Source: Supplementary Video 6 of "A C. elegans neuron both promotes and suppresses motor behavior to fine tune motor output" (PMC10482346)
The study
The authors use optogenetics, laser ablation, calcium imaging and genetics to ask how the interneuron RIM and its partner neurons regulate reversals, the bouts of backward crawling that interrupt forward crawling.

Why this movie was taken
It belongs to a set of 10 min recordings of spontaneous behaviour in different genotypes. This worm carries the avr-14(ad1302) mutation, affecting a glutamate-gated chloride channel, plus transgenes supplying wild-type avr-14 under two promoters: Pnmr-1 (interneurons AVA, AVE, AVD, RIM and PVC) and Punc-4 (A-type motor neurons DA and VA). Per the methods, day 1 adults were filmed one at a time on food-free agar plates with an automated tracking system. No stimulus is described. The image is a single greyscale view with no fluorescent marker shown; the worm is dark. The side label gives genotype and 8x playback; the clock (min:s) runs from 00:00.00 to 09:55.55. Distinct frames are about 1.3 s apart (estimated). No scale bar is given.

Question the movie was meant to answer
How often, and for how long, does a worm of this genotype spontaneously reverse during about 10 min of free crawling?

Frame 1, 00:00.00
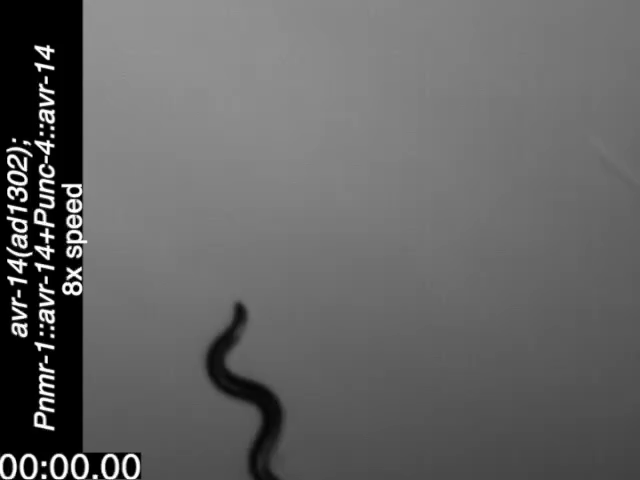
The locomotor circuit of this adult worm is holding its body in the alternating dorsal and ventral bends of a crawling wave. About one and a half smooth bends are visible, with the rest of the body out of view, so the body-wall muscles are contracting on one side while relaxing on the other, with no sign of paralysis or coiling.

In C. elegans generally, B-type motor neurons, supported by AVB and PVC, drive forward waves from head to tail. AVA, AVE and AVD recruit the A-type motor neurons DA and VA to send waves the other way, producing reversals. RIM is closely connected to this backward circuit and can release both glutamate and tyramine. Glutamate opening AVR-14 lets chloride through and usually inhibits the receiving cell.

This mutant has wild-type avr-14 put back in the backward-circuit interneurons, RIM, PVC and A-type motor neurons, so the recording tests whether glutamate inhibition there is enough to set reversal frequency and duration. With no stimulus or food described, reversals should arise from the circuit's own activity.

The visible tip is tapered but fairly blunt, so it is probably the head. One posture cannot show which way the wave is travelling, so forward or backward state remains open.

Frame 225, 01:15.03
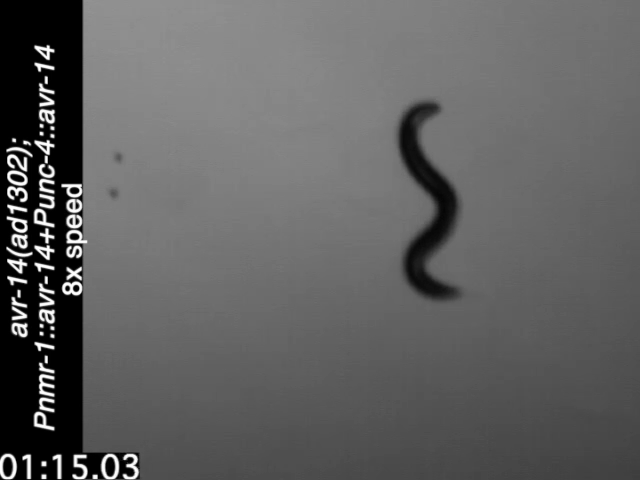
The worm's backward circuit breaks a steady run with a clear reversal, which ends in an omega turn. The whip-like tail now confirms that the blunter end is the head. Until about 00:54 the worm mostly crawls forward at about 0.15 body length per second, with regular waves and a faint track behind the tail, which fits B-type drive. It checks briefly near 00:25, slipping back by only about 0.06 body length.

From 00:55 to 01:00 the tail leads. Past two agar marks that stay still, the worm backs along its own curved track by nearly 0.9 body length while its bends pass from tail to head, as expected if AVA drives the A-type motor neurons.

By 01:01 the head has curled onto the midbody, which requires strong, sustained contraction of body-wall muscle on one side. From 01:03 the body reopens on a new heading and creeps forward at roughly 0.05 body length per second, apart from a 1 s withdrawal of the anterior body by about 0.1 body length at 01:06.

In wild-type worms, long reversals are the ones most likely to end in an omega turn, and tyramine from RIM sharpens that turn [PMC8570696]. The order seen here fits, but movement reports neither RIM activity nor tyramine.

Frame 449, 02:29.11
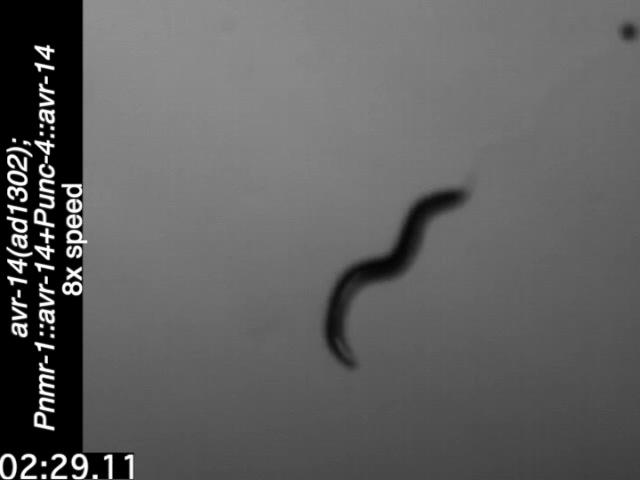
The worm's backward circuit dominates the first half minute, giving two reversals that each end in an omega turn, and a slow forward run with egg laying follows. From 01:17 to 01:28 the worm backs in three pulses of 2–3 s, separated by pauses or a small forward nudge, and covers about three quarters of a body length in a straight line. It then curls into a closed loop at 01:29–01:31. Forward crawling lasts only a few seconds before the worm backs again from 01:37 to 01:40, by about 0.3 body length, and makes another omega turn at 01:41–01:45. AVA and the A-type motor neurons were probably recruited repeatedly, with forward drive winning only briefly.

Two eggs emerge at the midbody, one by 01:52 and one by 01:55. Each stays fixed on previously clear agar while the worm slides away. Forward motion nearly stops in the second of each release. In other work, worms slow from about 1 s before egg release, probably through VC motor neurons [PMC5142809]. The vulva is ventral, and both eggs appear on the side toward which every omega turn so far has curled, so these are ventral turns.

From 01:55 the worm crawls forward at only about 0.06 body length per second, less than half its earlier pace, with checks of a few percent of a body length near 02:14 and 02:26.

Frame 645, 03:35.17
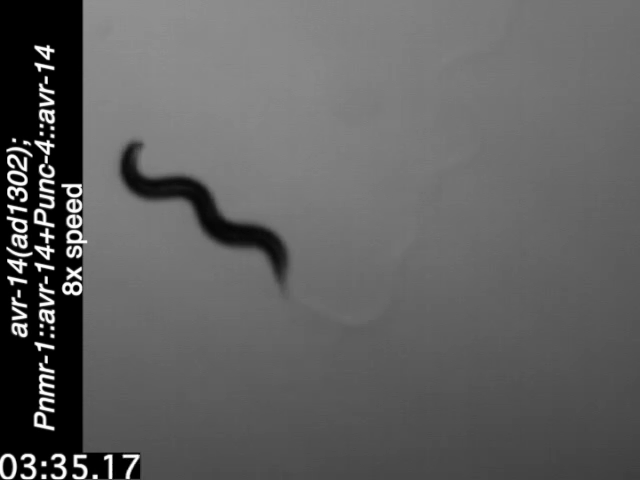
The forward circuit keeps the worm in a slow run, and a wide turn is interrupted by a short reversal. Until 03:02 the tail trails and the worm gains about 0.05 body length per second, with one small slip backward near 02:32. Progress then stops for several seconds while the head moves on a nearly still body.

Between 03:07 and 03:10 the anterior body swings to the ventral side, the side on which the eggs emerged, so head and neck motor circuits have probably begun the turn. From 03:14 to 03:16 the body slides backward by about 0.2 body length and the tail leaves its furthest-forward point. The anterior bend moves headward, as expected for a brief burst of A-type drive. The turn had therefore begun before this backing, but the reversal falls within it and may have helped reset the heading.

Forward sliding resumes by 03:17, and the body follows the head around the bend. By 03:35 the tail has passed through the curve and left one smooth U-shaped track, with the course about 90–95° from that of 02:50–03:02. Unlike the omega turns, the body stays open throughout, in keeping with other work in which short reversals mostly end in shallow turns [PMC3614513].

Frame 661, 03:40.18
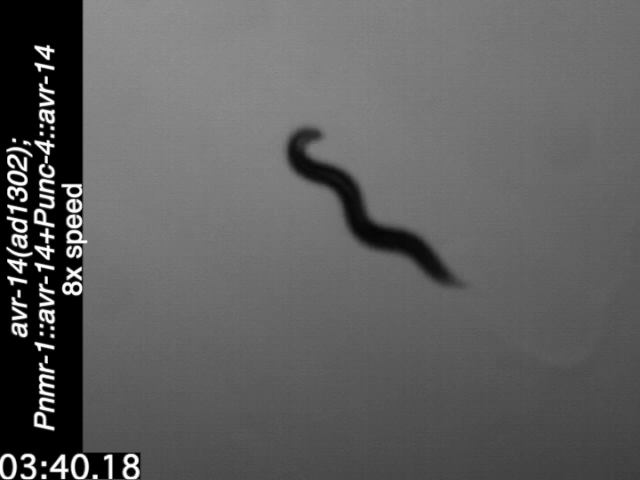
The forward circuit is still running, and the worm completes about one head-swing cycle in these 5 s without reversing. The apparent jump tailward near 03:37 comes from the tracker recentring, because the U-shaped track shifts with the worm. Measured against that track, the tail keeps drawing away, by roughly a quarter of a body length.

The anterior body uncurls, bends to the opposite side by 03:37, then hooks back by 03:40. Behind it, between 03:38 and 03:40, existing bends come to lie farther from the head and closer to the tail, the direction expected of forward waves. In C. elegans generally, B-type motor neurons sense bending in front of them and pass it backward, so each head swing probably seeds the next body bend.

Net progress is small in the last second, probably from some slip or slowing. The final head hook is deeper than the one at 03:35, and could be an ordinary swing or the start of a turn.

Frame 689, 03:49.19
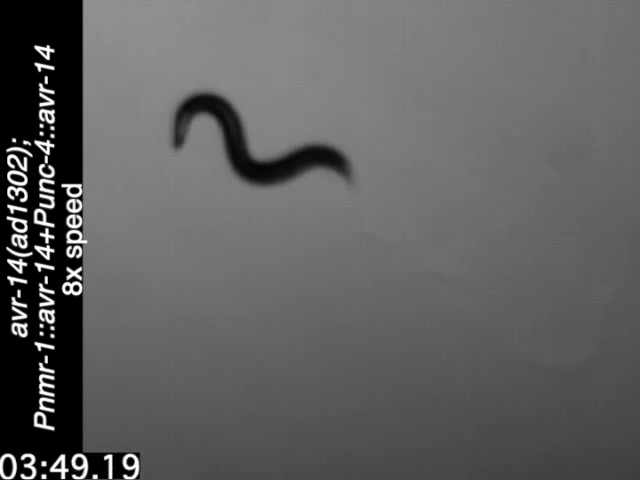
The forward circuit keeps running and speeds up, so the deep head hook at 03:40 was an ordinary swing, not the start of a turn. Until 03:43 the tail only creeps forward while the head swings to the other side. From 03:45 the worm advances about two to three times faster, and its tail ends about 0.6 body length farther along, with no backing.

The bend the anterior body makes at 03:45 stays nearly fixed on the agar while the worm slides through it, until the same bend lies just in front of the tail. This is a head-to-tail wave with little slip, as expected if B-type motor neurons hand bending backward. The new bends are also deeper and longer than the tight ones they replace, probably giving more travel per cycle. The body axis veers modestly, which a bias in head bending could explain without A-type motor neurons driving a reversal.

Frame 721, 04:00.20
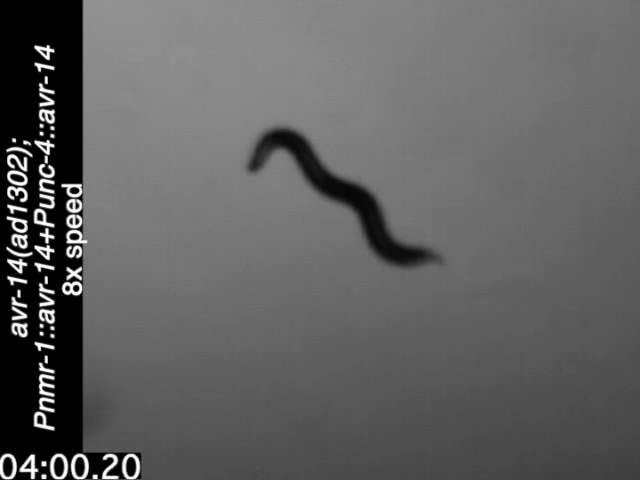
The worm's forward circuit hesitates for about 2 s and then resumes, without tipping into a measurable reversal. From 03:49 to 03:51 the body bends and tail stay almost where they were on the agar while only the head swings outward. The tail drifts back by no more than a few percent of a body length, too little to score as backing. Forward drive through the B-type motor neurons probably dipped, perhaps as backward interneurons such as AVA briefly became more active, but movement alone cannot separate these causes.

From 03:53 the tail slides forward again through bends held nearly fixed on the agar, and the worm gains roughly half a body length by 04:00 once a tracker recentring is allowed for. The head now alternates sides about every 2 s, and its swings fill the body with shorter, generally shallower bends. Head motor circuits are therefore probably seeding waves faster, each giving less travel than the long bends before.

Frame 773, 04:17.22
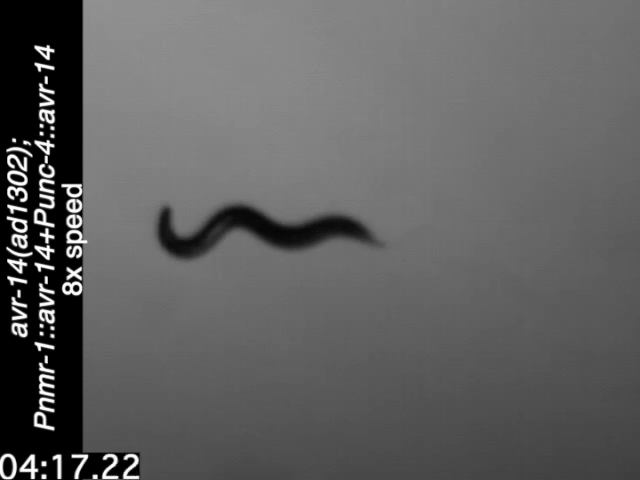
The forward circuit keeps running and settles into a steady, regular gait, with no reversal. The tail gains about 0.4 body length by 04:06, moving fastest after 04:03, and about as much again, more slowly, from 04:09 to 04:17. The bends keep passing tailward in every second between, including across a tracker recentring just after 04:08, so the run is unbroken.

The turn is gradual. A large head swing at 04:03, followed by a deep anterior bend to the other side at 04:06, precedes a change in body axis of about 20–40°. Head motor circuits therefore probably steered the worm during forward crawling, without A-type motor neurons backing it up first.

From 04:09, roughly two even waves fill the body. Their bends slip only slightly tailward while the worm slides through them, as expected if B-type motor neurons pass each head bend backward. The sharp head hook at 04:17 resembles the one at 03:40 and could be another ordinary swing or the start of a turn.

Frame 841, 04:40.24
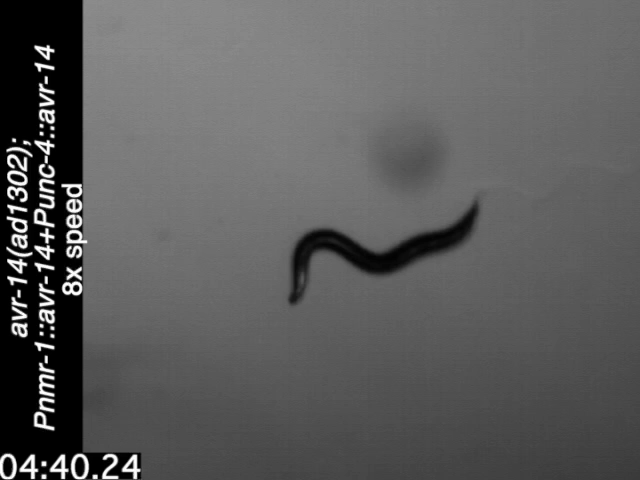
The worm's forward circuit carries it into a new run, and the sharp head hook at 04:17 again proves to be an ordinary swing. By 04:21 the head has crossed to the opposite side in a deep anterior bend. The body then follows onto a course about 20° from the earlier one and holds it to 04:40. Waves keep passing tailward throughout the turn, so head motor circuits probably biased this swing to steer without any help from backing.

From 04:21 the tail advances in every interval, by over one body length in total and fastest between 04:31 and 04:35. During that faster stretch, a bend just behind the head ends up near the tail, displaced only about a tenth of a body length backward on the agar. B-type motor neurons are therefore probably still passing bends tailward with modest slip.

With no reversal over these 23 s, backward drive from AVA through A-type motor neurons probably stays low. This alone cannot show that restored AVR-14 is holding it down.

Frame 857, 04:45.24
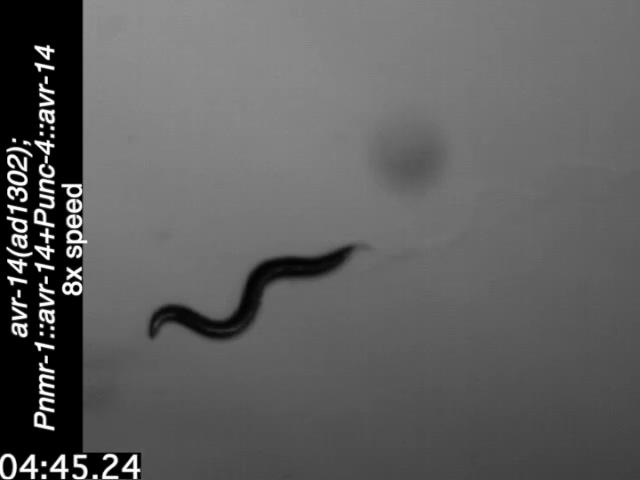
The worm's forward circuit is in fast, even crawling, with no reversal. The tail advances at every step, and the whole worm gains over half a body length in 5 s, on average above the pace from 04:21 to 04:40. Its course stays nearly straight, so left and right steering biases are probably close to balanced.

The head completes a full swing about every 3 s, and its sharp hooks again prove to be part of the ordinary rhythm. The deep bend behind the head at 04:40 ends up just in front of the tail by 04:44, slipping back only about 0.15 body length on the agar. Each head swing therefore becomes a tailward bend, as expected if B-type motor neurons relay it.

Such uninterrupted waves suggest that A-type drive is low, though whether restored AVR-14 contributes needs comparison with the unrescued mutant. With views 1 s apart, missed backing of any real length is unlikely here.

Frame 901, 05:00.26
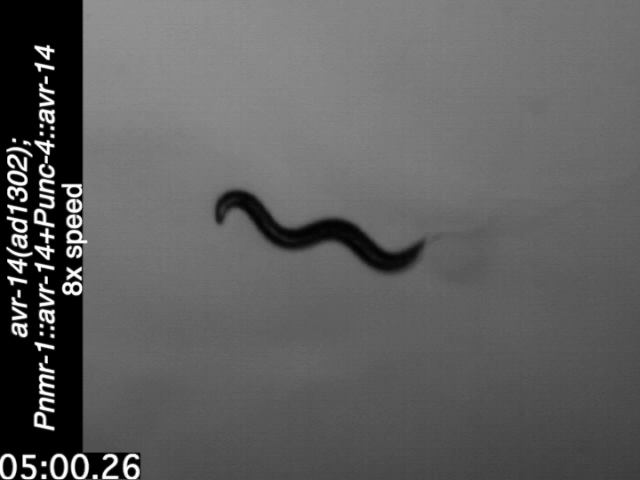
The worm's forward circuit carries it on for more than one body length, then steers, checks for about 1 s and goes on more slowly. Up to 04:54 bends pass tailward in every second and the tail keeps advancing.

The steering comes at 04:54–04:55. The head, bent to one side at 04:53, swings far to the other in a deep anterior bend, and the worm settles on a course about 30° away. Head motor circuits probably biased one swing, as in earlier turns. This time the run is not seamless: from 04:55 to 04:56 the body slips back by about 5% of its length while the tail stands still. Forward drive may have dipped, or backward interneurons may have been briefly active, but this is too small to score as a reversal. The bend formed near the head at 04:53 lies just in front of the tail by 05:00, having slipped only about a tenth of a body length tailward on the agar, so the head-to-tail wave survives the turn.

After 04:55 the tail gains ground at roughly half its earlier pace. Forward drive may have weakened, or the deeper bends may simply give less net travel; movement alone cannot separate these.

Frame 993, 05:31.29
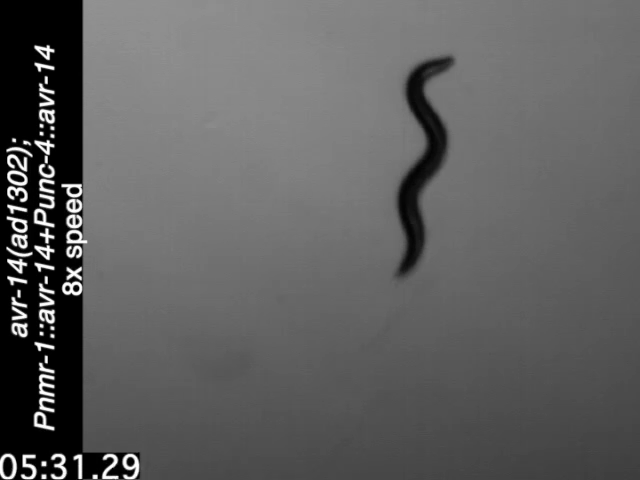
The worm's circuit breaks the long forward run with a short reversal and an omega turn, then returns to vigorous forward crawling. The worm advances until 05:05, pauses at 05:06, and by 05:09 has backed along its track by about a quarter of a body length, the tail moving away from its furthest-forward point. A-type motor neurons, recruited by AVA, probably drive this backing.

At 05:10 the head and anterior body curl into a tight coil, which requires strong one-sided muscle contraction. The curl is toward the ventral side, judged from where the eggs emerged earlier. In wild-type worms, tyramine released by RIM during reversals acts through SER-2 to deepen this ventral bend [PMC3614513], though this movie cannot show tyramine.

By 05:13 the head has passed out of the loop beyond the tail. By 05:15 the tail lies where the coil was, so the worm has slid through the bend as a head-to-tail forward wave. It then advances more than half a body length every 5 s, settling about 95° from its old course, so B-type drive probably dominates again.

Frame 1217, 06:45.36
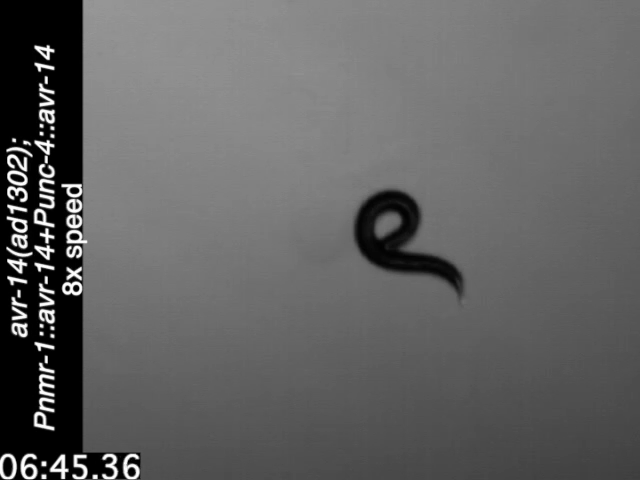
The worm's circuit sustains a forward run of about a minute, then makes the longest reversal so far, which runs straight into a deep omega turn. From 05:31 to about 06:33 the blunt head leads and the whip-like tail trails, with bends passing tailward at about 0.14 body length per second and mostly gentle course changes. This fits continuing B-type drive, with no reversal in it.

Forward motion fades at 06:33–06:35. From about 06:36 to 06:44 the tail leads, slowly at first and then at up to about 0.3 body length per second along the track. The worm backs by about one body length in a straight line by 06:43, and more along its curved path, with the bends running from tail to head. AVA and the A-type motor neurons are probably strongly active for these 8 s.

By 06:45 the anterior body has looped until the head meets the body behind it, again toward the ventral side. Body-wall muscles there are strongly contracted while the tail-end bend stays shallow. In wild-type worms, RIM glutamate and tyramine lengthen reversals, and long reversals favour omega turns [PMC8570696], so RIM may have helped couple the two here, although its activity is not reported.

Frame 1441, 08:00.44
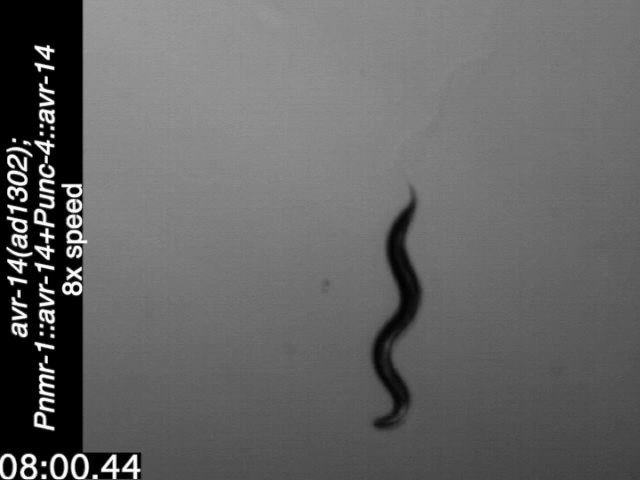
The worm's circuit makes another reversal and omega turn only about 25 s after the last, then reverses twice more before forward crawling is restored. The coil of 06:45 opens by 06:52 as the worm slides out through it, and forward waves run until 07:05.

By 07:08 the worm has backed by at least 0.3 body length, and at 07:09 the head folds into a tight ventral hairpin and passes the tail. The body reopens by 07:13 and creeps forward for about 3 s. From 07:16 to 07:20 bends run tail to head again and the worm backs about 0.6 body length along its curved path. This reversal ends without a coil: the head simply leads off on a course more than 90° away. A further 2 s bout of about 0.2 body length follows at 07:25–07:27. The cluster probably means that AVA and the A-type motor neurons were repeatedly recruited before B-type drive held.

From 07:27 to 08:00 the worm crawls forward at about 0.13 body length per second with a track behind its tail, finally nearly opposite to its 06:58 course. The clustering may reflect a lasting reversal-prone state, with RIM among the possible contributors, or chance.

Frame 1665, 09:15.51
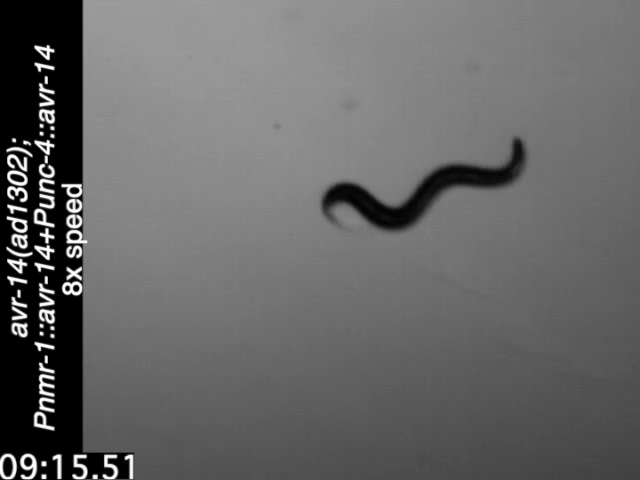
The worm's forward circuit sustains a long run, broken only by one short reversal, and then the worm makes an omega turn. Up to 08:18 the tail trails with a track behind it. At 08:18–08:19 the head folds back sharply to the dorsal side, opposite the omega turns. Instead of coiling through, the worm then backs by about 0.2 body length until 08:21 and leads off on a new course. The right-angle corner of its body at 08:25 is therefore the product of a short reversal as well as of head steering.

From 08:21 to 09:10 forward waves run without interruption, so B-type drive probably dominates. Between 09:10 and 09:11 the worm barely advances while the tracker recentres, and then the head curls ventrally at 09:12, closes a loop at 09:13 and passes the tail. Unlike the earlier omega turns, this one has no reversal before it longer than about 1 s, so the deep one-sided contraction of a turn does not need a long bout of A-type drive. In wild-type worms too, some omega turns occur without a preceding reversal [PMC8570696].

By 09:15 the head points about 115–120° away from the course before the turn. The tail remains hooked, as the last part of the body to round the bend under a head-to-tail wave.

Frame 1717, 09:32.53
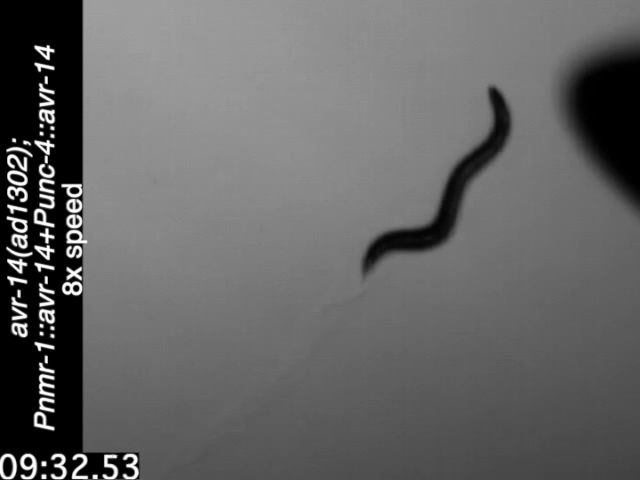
The worm's forward circuit has taken over after the omega turn, and no reversal occurs. By 09:18 the body has drawn out through the tail's hook, leaving a matching curved track, so the hook at 09:15 was the last of the turn passing off the tail under a head-to-tail wave.

Against agar marks and this track, the worm advances in every second, gaining nearly two body lengths in 17 s, with a single narrow track behind it. B-type drive is therefore probably strong and A-type drive low.

By 09:32 the head bends away from a large, blurred dark object and the body axis has veered slightly. The tracker's recentring brought the object into view, and no contact is seen, so ordinary steering is as likely as avoidance.

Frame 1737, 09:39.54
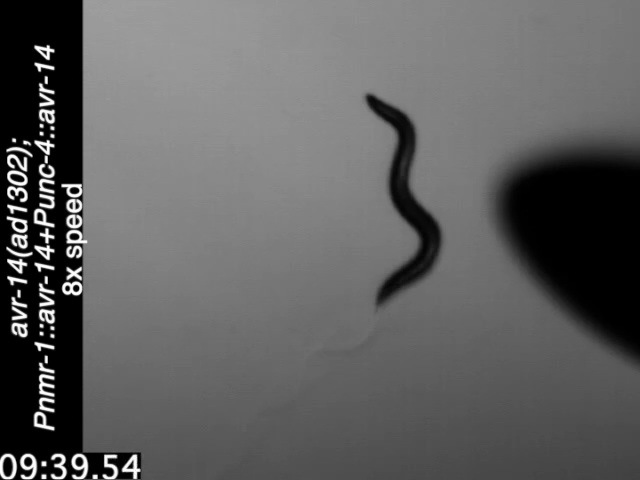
The worm's circuit stalls, backs very slightly, then steers away from the dark object and resumes forward crawling. From 09:33 to 09:34 the head hooks toward the object without visible contact while the tail slows. The head bend away at 09:32 was therefore probably just one phase of a swing, not avoidance.

By 09:35 the hook is gone, the bends lie nearer the head, and the body has slid back by about 7% of its length, the tail by about half that. This could be a brief burst of AVA and A-type activity, but it is too small and short to score confidently as a reversal.

At 09:36 the anterior body bends deeply away from the object. The tail then gains about a quarter of a body length by 09:38, and the axis ends roughly 40° from its 09:32 course. Head motor circuits probably steered while B-type drive recovered. Sensing the object could have prompted this, but spontaneous steering in earlier runs looked similar.

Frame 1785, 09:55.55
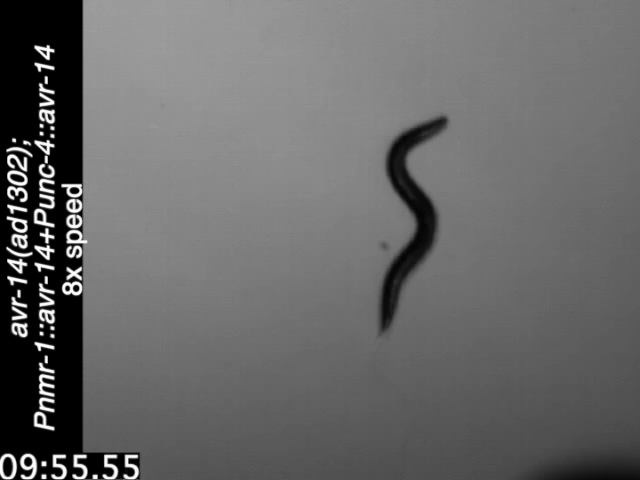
The worm's forward circuit carries it past the dark object and closes the recording without a reversal. The tail gains about 0.4 body length by 09:44, creeps roughly four times more slowly until 09:49, then gains another 0.6 by 09:55. The slow phase includes a stop of about 2 s from 09:46, with a backward drift of no more than about 3% of a body length. The body is nearly straight at 09:47, so weaker B-type drive or too little bending for thrust could explain it.

At 09:49 the head swings sharply toward the side where the object lies. The bend behind it is near the rear by 09:52, with modest slip on the agar, so this swing seeds a normal head-to-tail wave. The body axis ends tilted back toward that side, which weakens, but does not exclude, avoidance in the earlier turn.

Across the recording, forward runs dominate, broken by about a dozen clear reversals of roughly 2–9 s, which cluster at 00:55–01:40 and 06:36–07:27. Six of the seven omega turns follow a reversal directly. Whether restored AVR-14 sets this pattern needs many worms of this genotype, wild type and the unrescued mutant.

